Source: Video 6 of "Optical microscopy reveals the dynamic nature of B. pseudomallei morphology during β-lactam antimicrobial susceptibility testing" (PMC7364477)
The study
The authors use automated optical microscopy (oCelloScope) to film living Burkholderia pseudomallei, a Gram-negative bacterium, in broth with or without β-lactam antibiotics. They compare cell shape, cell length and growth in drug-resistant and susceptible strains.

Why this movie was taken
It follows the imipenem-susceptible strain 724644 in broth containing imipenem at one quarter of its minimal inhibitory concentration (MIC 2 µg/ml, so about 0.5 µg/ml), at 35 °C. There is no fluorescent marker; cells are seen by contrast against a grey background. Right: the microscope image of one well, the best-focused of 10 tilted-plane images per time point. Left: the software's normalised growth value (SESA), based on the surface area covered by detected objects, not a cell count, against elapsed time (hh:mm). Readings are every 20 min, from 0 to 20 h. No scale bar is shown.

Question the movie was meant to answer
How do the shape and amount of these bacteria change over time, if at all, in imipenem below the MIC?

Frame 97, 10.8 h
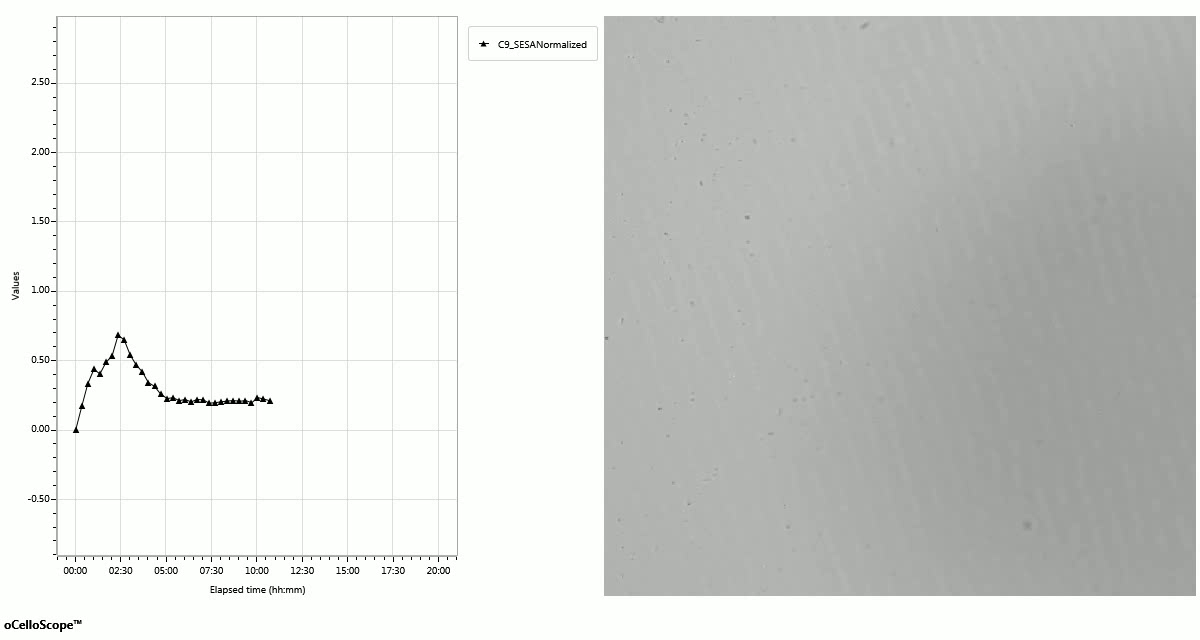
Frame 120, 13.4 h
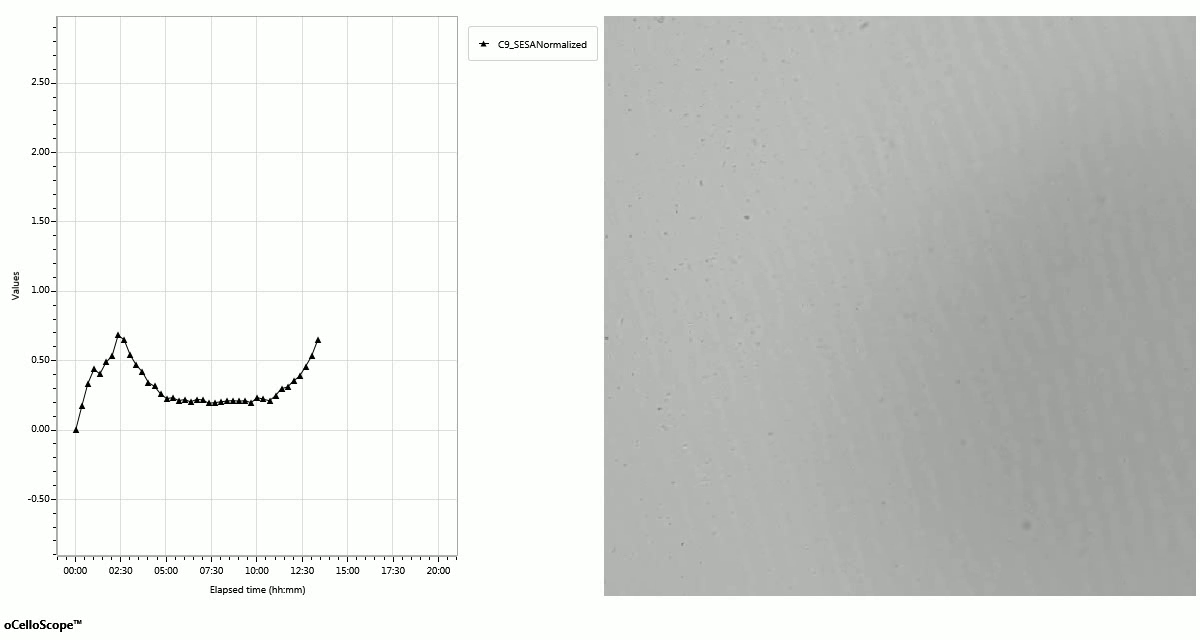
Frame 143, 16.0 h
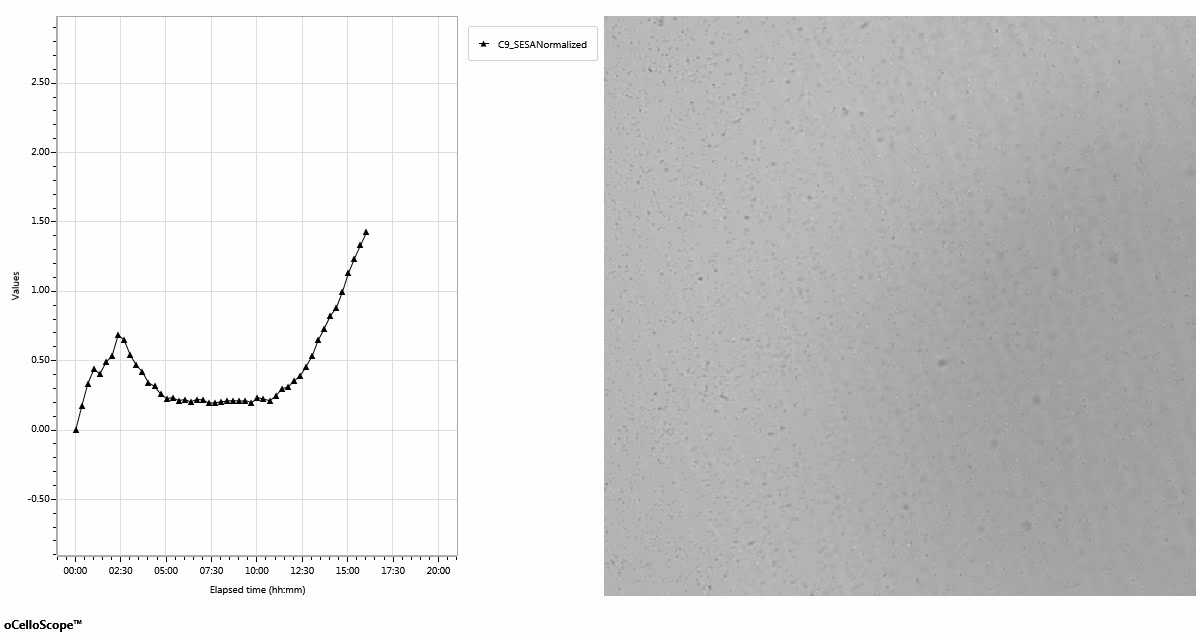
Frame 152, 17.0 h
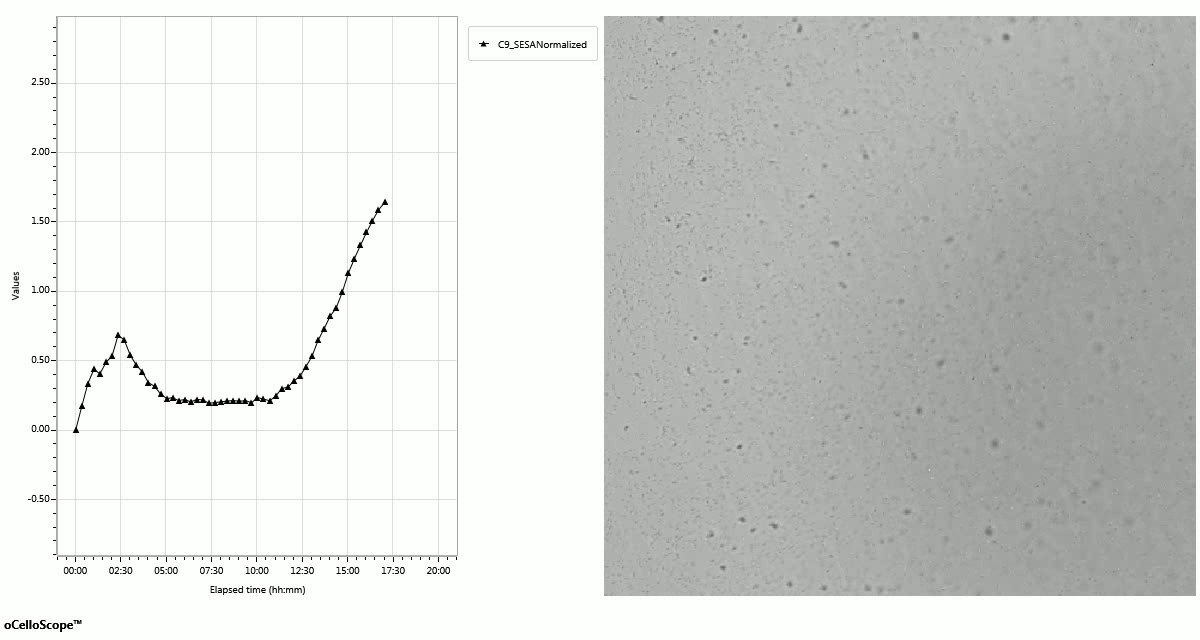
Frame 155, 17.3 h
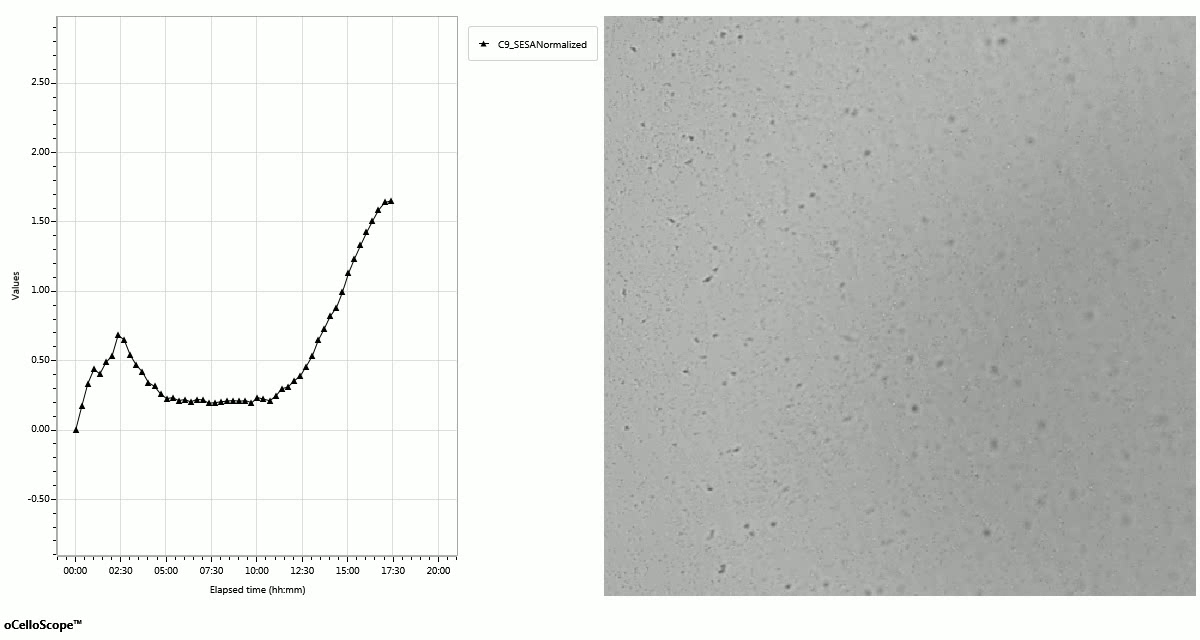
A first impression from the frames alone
Regrowth seems to run at near drug-free speed from its first detectable moment, not after gradual recovery. Frames: the growth value bends up from about 0.21 after 10.8 h, reads roughly 0.35 at 12 h, 0.65 at 13.4 h, 0.88 at 14.3 h and 1.42 at 16 h, so the raw curve appears to accelerate. Inference: if the value is log10 of covered area and the plateau (about 1.6 times baseline) is static debris, subtracting it leaves an excess that doubles about every 43 min from 12 to 14.3 h and about every 50 min from 14.3 to 16 h. That is close to the 46 min drug-free figure cited in the notes for 37 °C. The acceleration may therefore be a small, fully growing minority emerging from an inert background. If that minority had grown at this pace from time zero, its starting share would be roughly one in 100,000, on the scale of pre-existing rare variants; if it began growing only at about 5 h, as after drug decay, its share would be nearer one in a thousand. The curve cannot choose between these.

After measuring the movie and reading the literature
Regrowth after drug killing looks near normal speed
In the one well filmed, after a low dose of imipenem wiped out most of these bacteria, the signal that came back from about 11 h rose almost as fast as the same strain grows without drug, but the curve cannot say whether a few survivors grew at full speed or many cells recovered gradually.

What is missing comes first: one well (n = 1 of 1), no drug assay, no viable counts, no single-cell tracking. The test of a single constant rate came out against it.

In imipenem at a quarter of its inhibitory concentration, strain 724644 first grew, then rounded up and lysed, sat flat from about 5 to 10.8 h, and regrew. The question is whether regrowth was at full speed when first seen.

The readings are real. The plateau is flat (0.212 +/- 0.010) and the rise starts at 11.0-11.4 h. The growth value behaves as log10 of covered area: my own segmentation tracks it with slope 0.98. Subtracting the plateau gives doubling times of 40 min (12-14.4 h) and 48 min (14.2-16.1 h) from the chart, and 47-49 min from pixels.

The supplement holds the needed control: the same strain without drug doubles in about 43 min, and its movie gives 44.5-50 min. So the regrowing signal is close to normal. At matched chart values it is about 10% slower (25% without subtraction), and slower still higher up (61 vs 43 min).

The stronger claim, full speed from the first moment and no gradual recovery, is not shown. Constant background plus one exponential leaves structured residuals. A model with no inert background, in which the whole plateau gradually resumes, fits better. With the rate fixed to the drug-free value, viable fractions from 1% to 100% fit alike, starting anywhere from 8 to 13 h. About a quarter to a third of plateau objects stay fixed for 2.7 h, against 1% by chance, so a static background exists, but its share is unknown. The extrapolated starting share of about one in 100,000 is arithmetically right but inherits these assumptions.

Rare variants are only weakly disfavoured. The paper says cells replicate after '11 to 11.3 h'. If that is the spread among three wells, one or two founders per well would seldom be so synchronous (4-6%), but it may be two adjacent readings of one well. The 'average of triplicates' in Fig. 3A matches this single well kink for kink, so it adds no replication.

The paper reports the lag and regrowth, not its rate. Normal-rate regrowth once a beta-lactam falls below a threshold is established in E. coli. A B. pseudomallei enzyme slowly hydrolyses imipenem, a possible but untested cause. I judge this an ordinary case of a known kind. Replicate wells over several inocula, drug assays at 5 and 10 h, and viable counts during the plateau would decide it.

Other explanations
1. Gradual, population-wide recovery (spheroplasts re-forming rods, growth rate ramping between about 11 and 13 h). For: fits as well without inert background (AICc -259.5; final doubling 56 min, start 12.2 h); the paper says spheroplasts formed and morphology was later restored. Against: needs essentially all plateau objects viable, while some sit fixed for hours. About 40%.
2. Pre-existing rare resistant variant. For: extrapolated share at time zero 0.4-1.5 in 100,000 of baseline area, reproducing the first reader's figure. My inoculum estimate (0.5 McFarland taken as 1e8/ml, 1:50, 90 ul: about 1.8e5 cells per well) gives about 0.7-2.6 founders per well. Against: if 'replicate after 11 to 11.3 h' is the spread of three wells, three wells agreeing within 20 min has probability 4-6% at 0.7-2 founders, 43% at 20 and 94% at 100. That phrase may instead be two adjacent readings of one well (11.02 and 11.36 h), so this is weak. About 10%.
3. Enzymatic or chemical loss of imipenem with a sharp growth threshold. For: a B. pseudomallei enzyme hydrolyses imipenem slowly; a step-like growth response is established for another beta-lactam. Against: no drug assay; strain and enzyme level unknown. This is a possible cause behind the best explanation and can coexist with 1; untested.
4. Measurement effects: codec keyframes inflate pixel counts every 12 frames; cell settling probably raises the first-hour curve; image jumps spoil readings after about 17.5 h. They do not create the 11-16 h rise, but low-value curvature could come from detection thresholds (the drug-free well also reads slower at low values: 53 min at 1.7-2.7 h, against 43 later).

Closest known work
Nearest opened: PMC4547850, E. coli TEM strains with cefotaxime. Cells die until external drug falls to a threshold, then grow; 'cells divide at a normal rate' below it, a step function. Same: crash then regrowth at a normal rate after drug loss. Differs: organism, drug, expressed beta-lactamase, inoculum varied. Left as new: only a rate estimate for one B. pseudomallei strain in one well of sub-MIC imipenem, cause unmeasured.
PMC12880740 (abstract seen in a check, not opened): Enterobacterales spheroplasts after meropenem 'readily recover to rod shape and normal growth' on drug removal. Same morphology and recovery; differs in organism and imposed removal.
PMC13712847 (abstract seen in a check, not opened): Shewanella spheroplasts revert and resume growth after drug removal.
PMC13738345 (opened): B. pseudomallei OXA-57 slowly hydrolyses imipenem (kcat 0.04 per s, KM 51 uM). Gives a possible cause; no regrowth kinetics in the passages read.
PMC6299660 (opened): same group and SESA normalized method; no sub-MIC regrowth rate in the passages read.
PMC4678198 (abstract seen in a check, not opened): drug-tolerant fraction of B. pseudomallei after 24 h high-dose drug.

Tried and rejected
Linear reading of SESA: rejected (area rises 15- to 21-fold; log r 0.987 vs linear 0.90). Abrupt hinge with no background: rejected (rms 0.031 vs 0.013-0.020). Wholly inert, fixed plateau objects: not established (23-33% fixed over 2.7 h); codec flicker may hide some. Using Fig. 3A as a triplicate test of synchrony: rejected because the line matches the single well. Spatial clustering of new objects to find rare founders: variance/mean 1.3-2.6, mildly patchy, not decisive since cells may swim or settle. Single-cell division tracking: judged not possible at one reading per 20 min and a few pixels per cell. Bp1651 and AMC wells as replicate tests: confounded by filaments.

